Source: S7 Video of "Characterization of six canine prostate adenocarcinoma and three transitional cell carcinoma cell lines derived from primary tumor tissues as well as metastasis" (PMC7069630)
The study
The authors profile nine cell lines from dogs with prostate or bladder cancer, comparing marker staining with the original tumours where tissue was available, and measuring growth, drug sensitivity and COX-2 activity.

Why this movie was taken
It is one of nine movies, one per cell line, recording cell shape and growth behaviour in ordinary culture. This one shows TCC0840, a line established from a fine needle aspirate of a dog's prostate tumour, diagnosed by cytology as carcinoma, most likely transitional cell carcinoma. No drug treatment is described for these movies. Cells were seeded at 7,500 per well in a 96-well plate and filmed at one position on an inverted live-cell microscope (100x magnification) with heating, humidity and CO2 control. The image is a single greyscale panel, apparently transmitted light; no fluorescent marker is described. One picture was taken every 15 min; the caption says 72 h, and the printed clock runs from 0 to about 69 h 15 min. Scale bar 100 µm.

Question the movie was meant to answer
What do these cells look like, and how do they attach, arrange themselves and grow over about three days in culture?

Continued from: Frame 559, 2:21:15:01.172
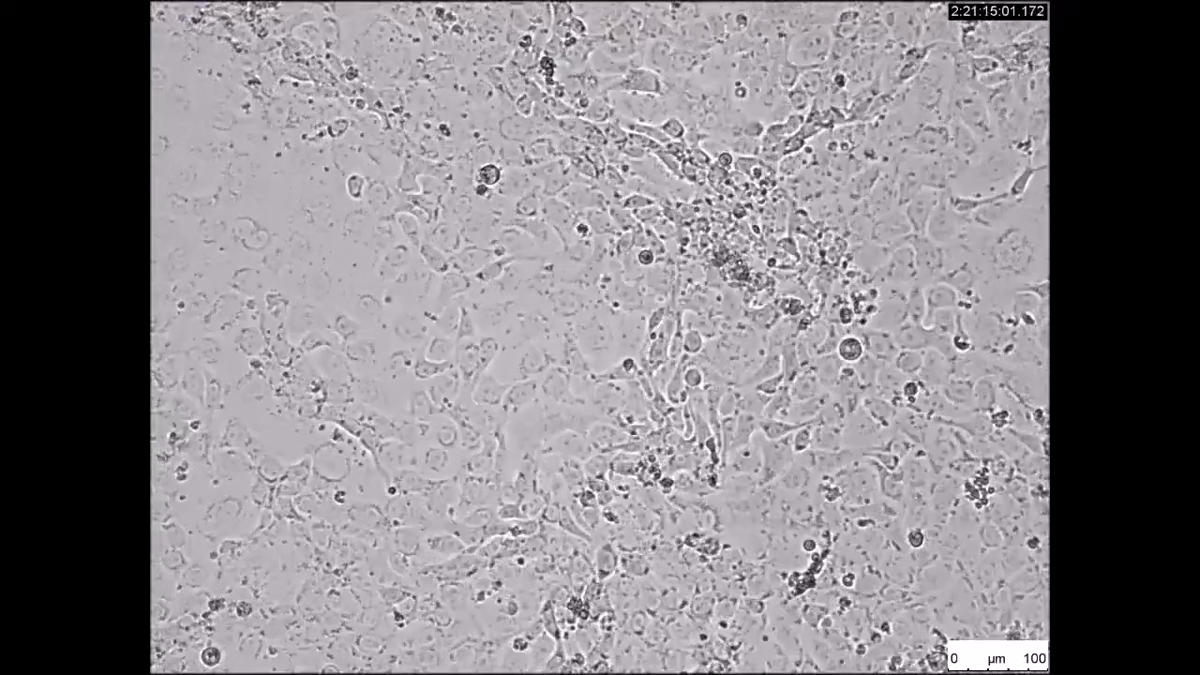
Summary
These canine carcinoma cells behave as a dividing, loose epithelium: neighbours mostly stay joined, margin cells spread into free space, and contacts form and break. At clock zero they were already attached as flat islands. An early bridge between the two upper islands lasted from about 3 to 7 h and failed, but they fused at 11:30–13:30 and held. The lower island then joined the large sheet (18:30–21:15), enclosing holes that closed by about 29 h. Bare substrate fell from about 54% of the field to 23% at 17 h and 1% at 34.5 h, and the last pocket filled by about 36 h. Many cells rounded, showed a metaphase-like bar and became two, usually within about an hour.

After closure, the cells did not settle. Some still divided, while round bodies and debris gathered into clumps from 36–40 h. Loose material, and probably the cells beneath, drifted toward the upper edge by 52 h, partly reversing by about 61 h. From about 52 h some rounded cells took about four hours to split or blebbed apart. Narrow cells formed cords around the main clump at 65–69 h. Cadherin junctions and actomyosin tension probably underlie the sheet's behaviour, but neither was imaged.

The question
The movie answers most of it. Shape and arrangement are clear: 00:00 shows broad, polygonal to elongated cells in flat islands, with a few solitary spindle cells. By 17:00 the upper islands have fused, by 1:10:30 the sheet is nearly closed, and 2:04:00 and 2:21:15 show an uneven layer of cords, clumps and thin cells. Attachment itself is missed, because the cells had already spread at clock zero.

Growth is real. At least a dozen divisions are visible in the first 8 h, about eight more by 17 h and nine more by 26 h, with at least a few in each interval up to 52 h. Spreading and entry from outside the field also helped cover the bare area. These counts are minimums and debris hides later events, so neither a doubling time nor a true decline can be taken from them, and one position cannot represent the well.

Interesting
First, cords and clumps form, loosen and reform after closure. Contractile cells may pull neighbours and debris together, or debris may collect where cells are already crowded. The pattern is clear, the cause uncertain. Nuclear tracking with traction force microscopy, with and without blebbistatin, would test this.

Second, the main hole shrank, sprang wider by about a third as its rim became smooth, stalled, and then closed unevenly, one rim sharp and the other flattened. Sheet tension may oppose closure while margin cells crawl in, perhaps with an actomyosin cable, and rim cells divide in place. I am moderately confident. Live F-actin and myosin imaging, comparing Arp2/3 with myosin inhibition, could separate them.

Third, cells died without a described drug, early and late in different ways. A flat cell blebbed at about 4:30, before any crowding. After about 61 h, at least three large cells that had rounded, two of them for about five hours or more, blebbed apart, and one pair of fresh daughters never flattened. Late mitosis may be failing, through spent medium, imaging stress or chromosome errors; the sequence is clear, the cause is not. A histone label with a caspase-3/7 reporter, with and without medium renewal and light exposure, would test it.

